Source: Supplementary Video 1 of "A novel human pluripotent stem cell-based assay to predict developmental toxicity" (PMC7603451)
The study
The authors grow human induced pluripotent stem cells as 3D embryoid bodies (EBs), one per well of a conical-bottom 96-well plate, steer them towards heart muscle cells over about a week, and use contraction as the readout for testing chemicals.

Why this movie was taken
Judging by file order, it is one of three example movies (Videos 1-3) illustrating the beat score: 2 if the entire sphere contracts, 0 if no movement is seen within at most 10 s of observation, 1 for anything in between. Which score this file illustrates is not stated, nor are the cell line (BIONi010-C, IMR90-1 or IMR90-4) and any chemical treatment. Single panel, light microscopy, no fluorescent markers. Scoring is done on the last day of the assay. Frame interval and duration are not given; the red scale bar's label is not legible.

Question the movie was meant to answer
Does the EB contract during the recording, and if so, over how much of its area?

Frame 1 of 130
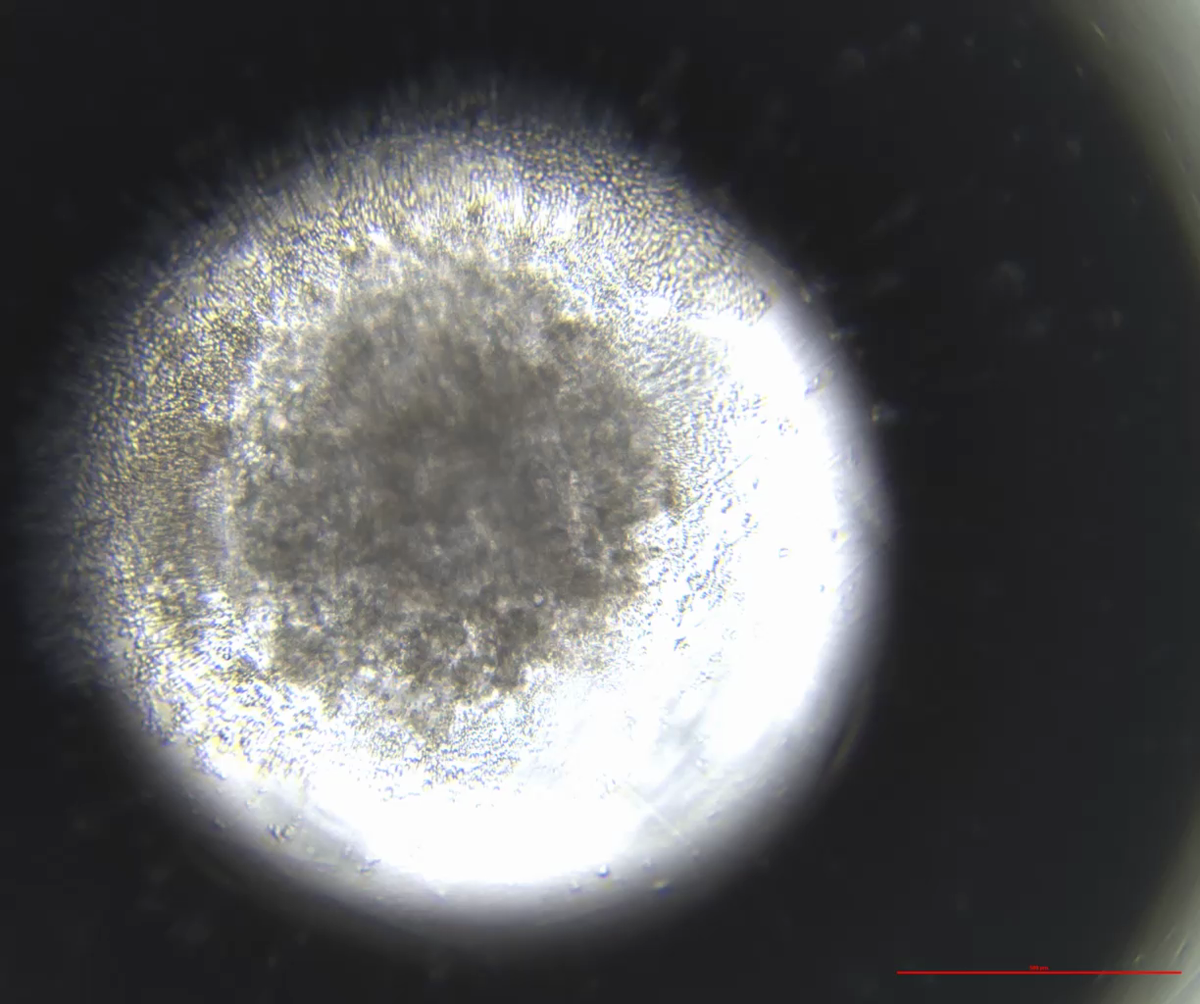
The embryoid body (EB) is a ball of human iPSC-derived cells, pushed through mesoderm toward heart muscle in about a week by signals that in such protocols usually mean early WNT activation followed by WNT inhibition. If enough cells have become cardiomyocytes, pacemaker-like cells among them fire spontaneously, calcium entry releases more calcium from internal stores, and actin–myosin sarcomeres shorten. Gap junctions pass the action potential between neighbours, so a well-connected muscle population should pull the whole sphere together, whereas muscle islands among non-cardiac cells would twitch only locally. The beat score therefore sums up differentiation, survival and electrical coupling, and a chemical that disturbs any of these could lower it.

At this moment the EB is a compact but ragged mass, its centre opaque because light must cross many cell layers, and its lumpy, thinner rim letting more light through. The finely grained carpet around it, reaching up the well wall, is probably cells that have spread or been shed from the EB, though well-surface texture could contribute. Such attachment would resist contraction at the edge. Nothing here identifies cardiomyocytes, since unlabelled tissue looks alike, and a single frame cannot distinguish a resting beating EB from a silent one. Repeated, reversible inward displacement of its tissue would.

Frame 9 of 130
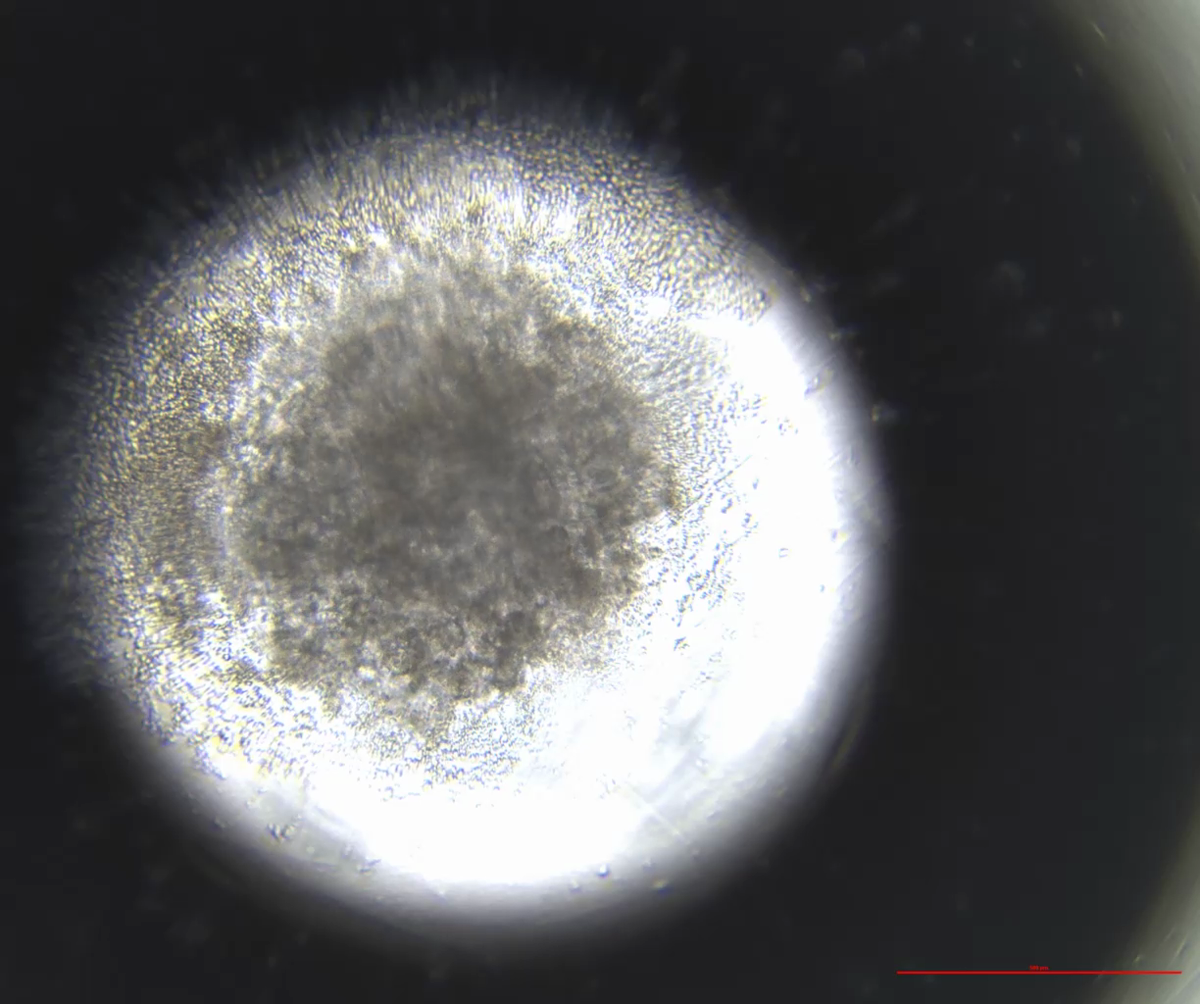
The EB is in continuous, uneven motion, which makes active contraction by cardiomyocytes the likeliest explanation. At every frame step roughly two thirds or more of its area shifts, and the fastest region wanders: the upper-left tissue early on, then the lower-left flank, then the left side again at several points. The core and right flank move too, more slowly. The surrounding carpet hardly moves at all, so stage drift or refocusing of the whole field is unlikely.

There is no rest phase here from which a single beat could be read. Muscle coupled well by gap junctions would be expected to shorten nearly together and then pause. A moving hot spot fits better with several groups of cardiomyocytes firing at different times, or with excitation that travels around the tissue, though soft tissue dragged by a contracting neighbour would also move late. The displacements are small, about one hundredth of the EB's width or less, and the blurred, opaque core probably hides some of its own motion.

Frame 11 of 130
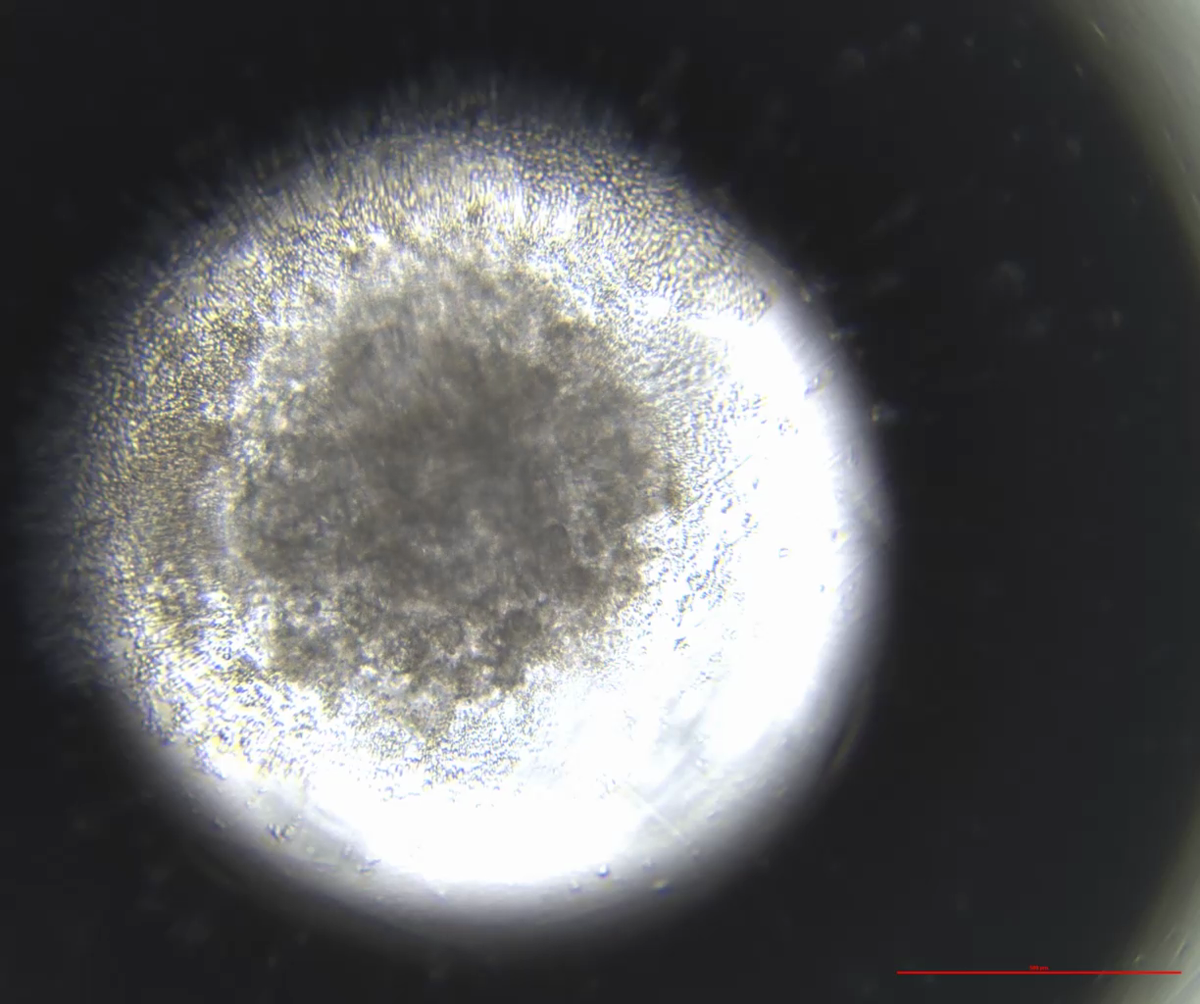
The EB's muscle goes on contracting without a pause, and the strongest movement passes from one side to the other. In the first frame step the left margin and lower-left flank move fastest. In the second they slow, and the right flank and the thin tissue at the top quicken. Clusters inside the right flank change relief as they move, so the active region is wider than the left side that led the earlier frames.

An alternation of this kind suggests that the two sides are not activated together. Excitation may be spreading across the EB, or separate muscle groups may be firing on their own rhythms, and two frame steps cannot tell these apart. Summed over its face, the EB has become slightly smaller, by about half a percent since the previous few frames, so some of the shortening is not cancelled by stretch elsewhere. The surrounding carpet stays put. Which patches are pulling and which are being pulled cannot be read from unlabelled tissue.

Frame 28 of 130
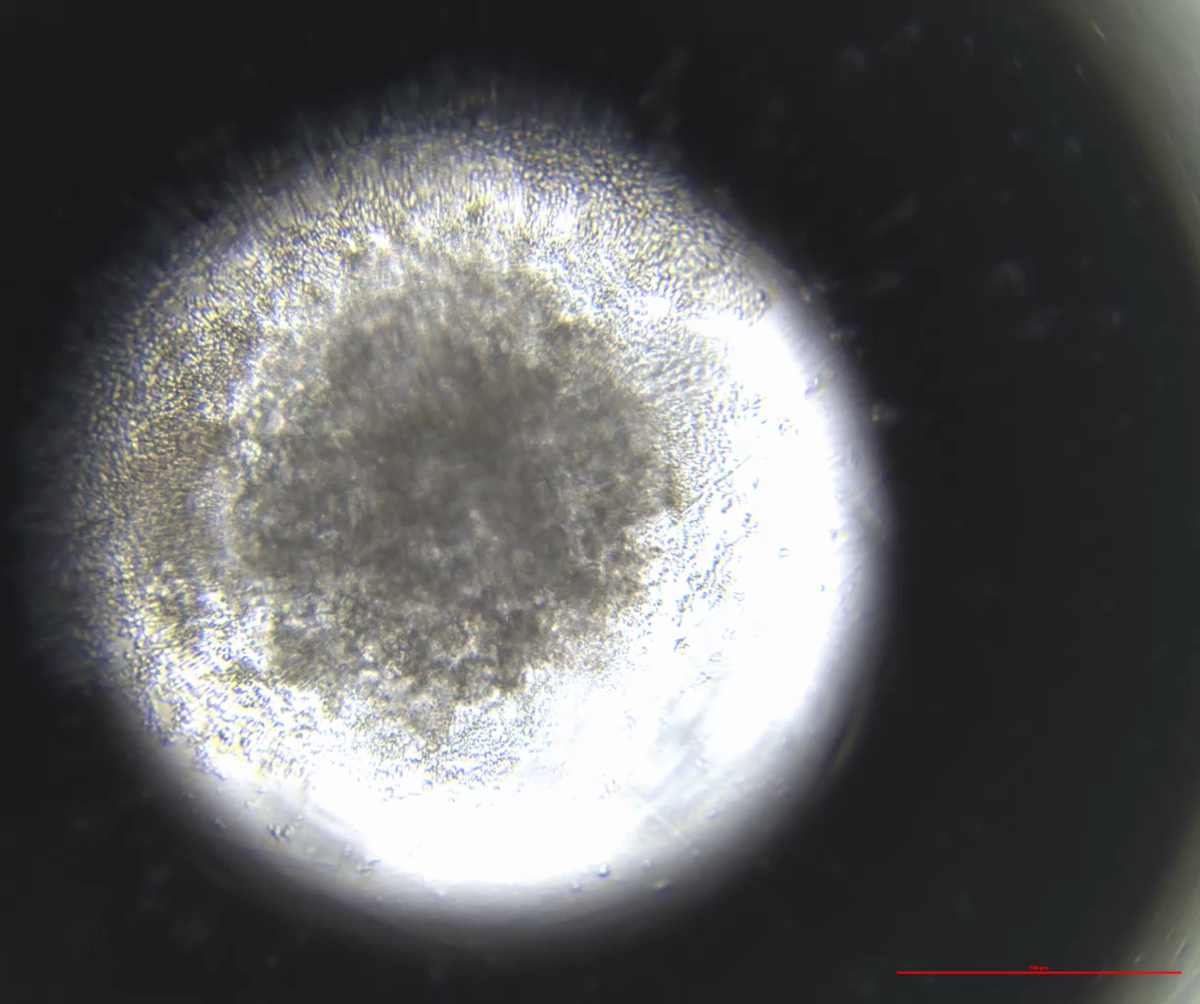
The EB's muscle keeps working hard for the first third of this interval and then quiets without ever coming to rest. Until about frame 17 almost the whole face moves, fastest in the lower-left flank, where tissue shifts by more than two pixels per frame, about half a percent of the EB's width. From frame 18 to 27 the speed falls to about half, yet 40% or more of the area is still shifting at nearly every step. At frame 28 the right flank quickens again.

A fall in amplitude with persistent local movement suggests that fewer cardiomyocytes are firing at once, or that they are firing further apart in time. It does not look like one muscle relaxing, since a coordinated beat should leave the tissue still once calcium has been pumped back into stores. The lower cell clusters also change focus and position, so movement reaches most of the EB's face. Whether each moving region contracts itself or is dragged by its neighbours remains open.

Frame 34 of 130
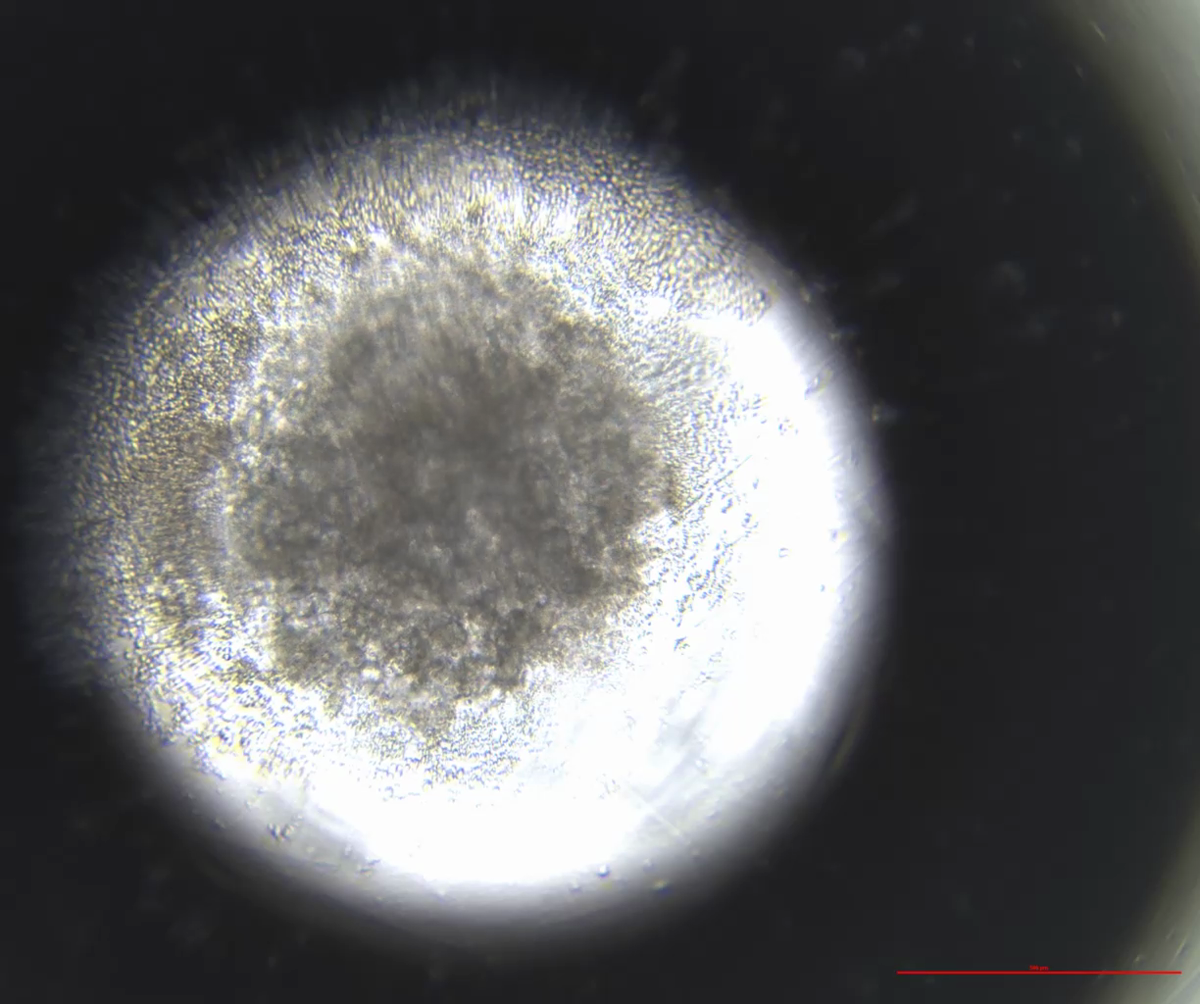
The EB's muscle becomes more active again, but region by region. The right flank leads at frame 28. The upper-left lobe and the thin tissue above it jump at frame 30, while the right flank speeds up again over the next step. The left margin quickens at frame 33, and by frame 34 both flanks and the lower cells move together. No part of the interval is still, although single steps of lower speed alternate with faster ones.

The bright cell cluster on the left margin stays recognisable and only begins to soften at the end, when its flank speeds up, and the lowest tip of the EB starts to draw slightly inward. The rim is therefore not simply passive, or at least it is pulled by muscle nearby.

The changing order of regions argues against one pacemaker driving the whole sphere in step. Competing pacemaker-like groups, patchy coupling through non-cardiac cells, or a wave that takes different paths could each produce it.

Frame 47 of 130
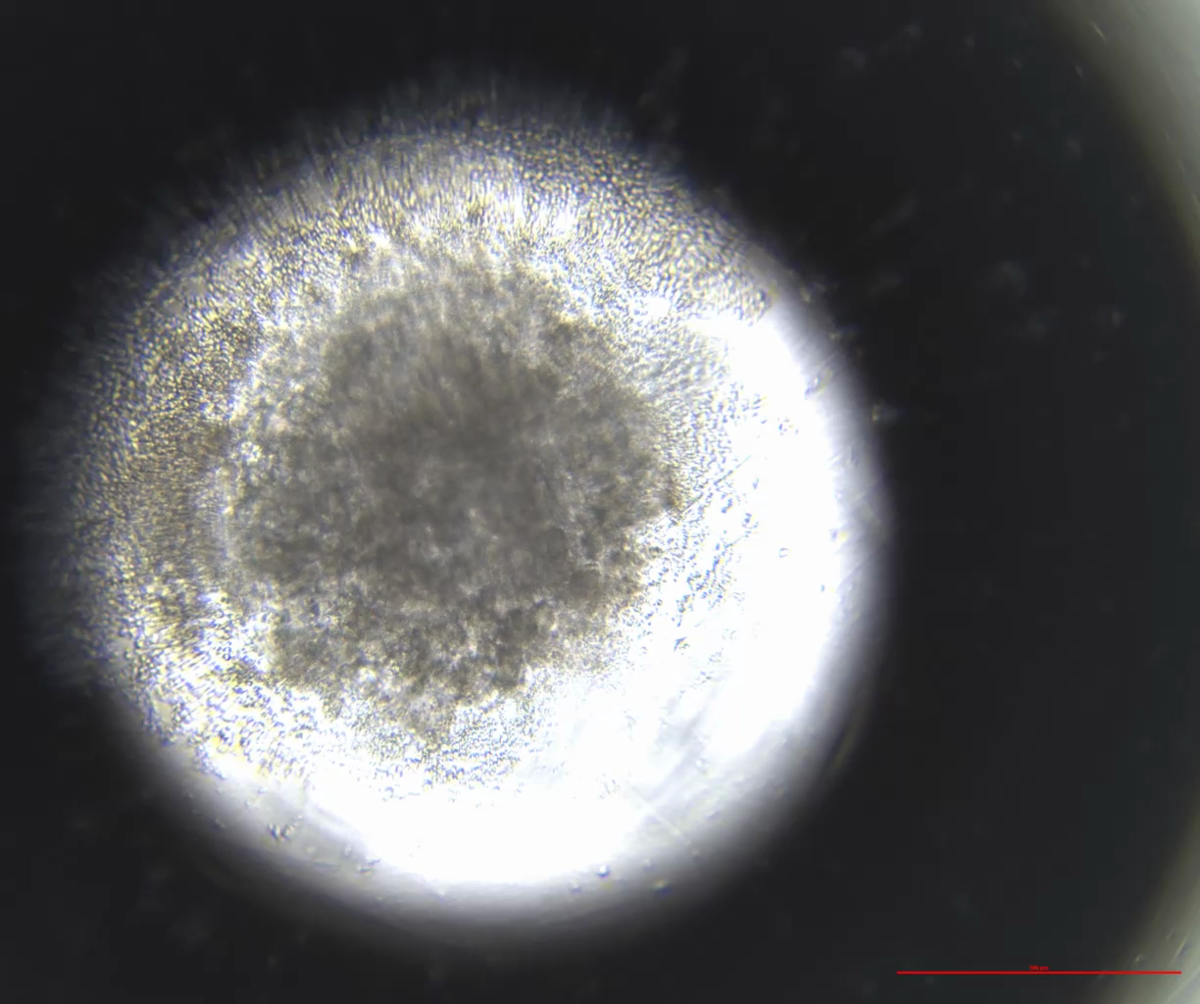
The EB's left side leads the contraction for several frames, and local displacement reverses there. The bright left-margin cell cluster blurs and slides along the margin around frames 35 and 36, then returns and is sharp again by about frame 40. The lower-left flank moves fastest over the same frames. Reversible displacement is what cardiomyocytes should produce as they shorten and then clear calcium, with elastic recoil of the stretched tissue helping. Passive creep would not restore the landmark.

Movement eases around frames 42 to 45 without stopping, and the core keeps shifting slightly throughout. At frames 46 and 47 both flanks speed up, the right flank abruptly, so opposite sides of the EB are active within the same frame step. That could be coupling between them or a coincidence of two rhythms.

The landmark supports contraction and recovery of the left flank. It does not show a whole-sphere beat, because the other regions rise and fall at different times.

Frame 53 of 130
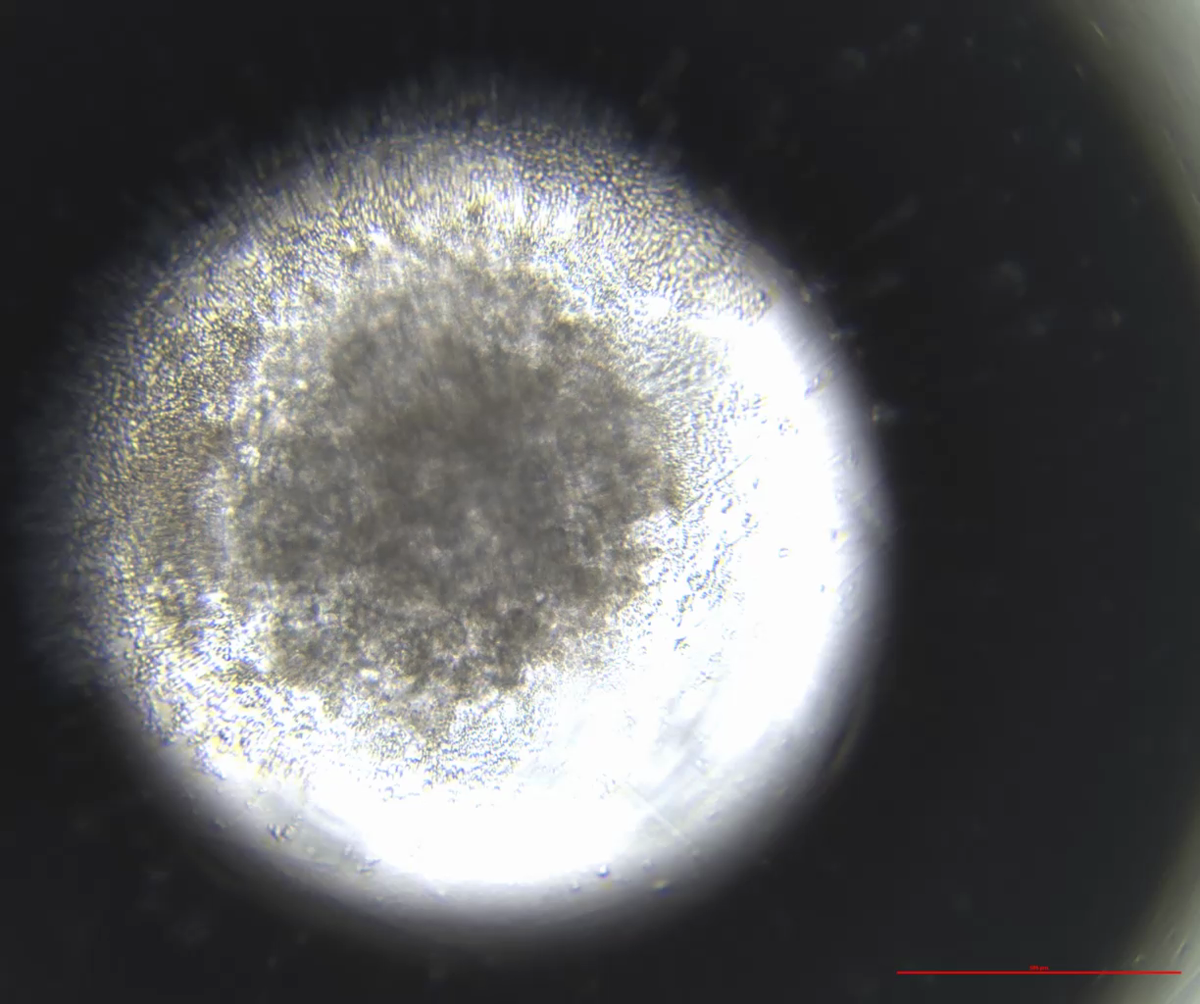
Contraction moves around the EB again, with no relaxation of the whole muscle. After both flanks quickened, the lower-left flank is fastest at frame 48. The right flank is fastest at frame 52 and the left margin one frame later, by which time the right has slowed. Some 70% of the area is moving in a typical frame step.

A right-then-left sequence at frames 52 and 53 is what a wave crossing the tissue would give, as gap junctions pass the action potential from cell to cell. It could equally be the right flank pulling on the left, or two groups that happen to fire in turn. Earlier steps showed other orders, so there is no fixed conduction direction.

The left-margin cluster stays recognisable. The compact upper-left lobe also persists, so it is a poor marker of rest: it keeps its shape while the flanks are moving. The outer outline shifts little and the surrounding carpet still less.

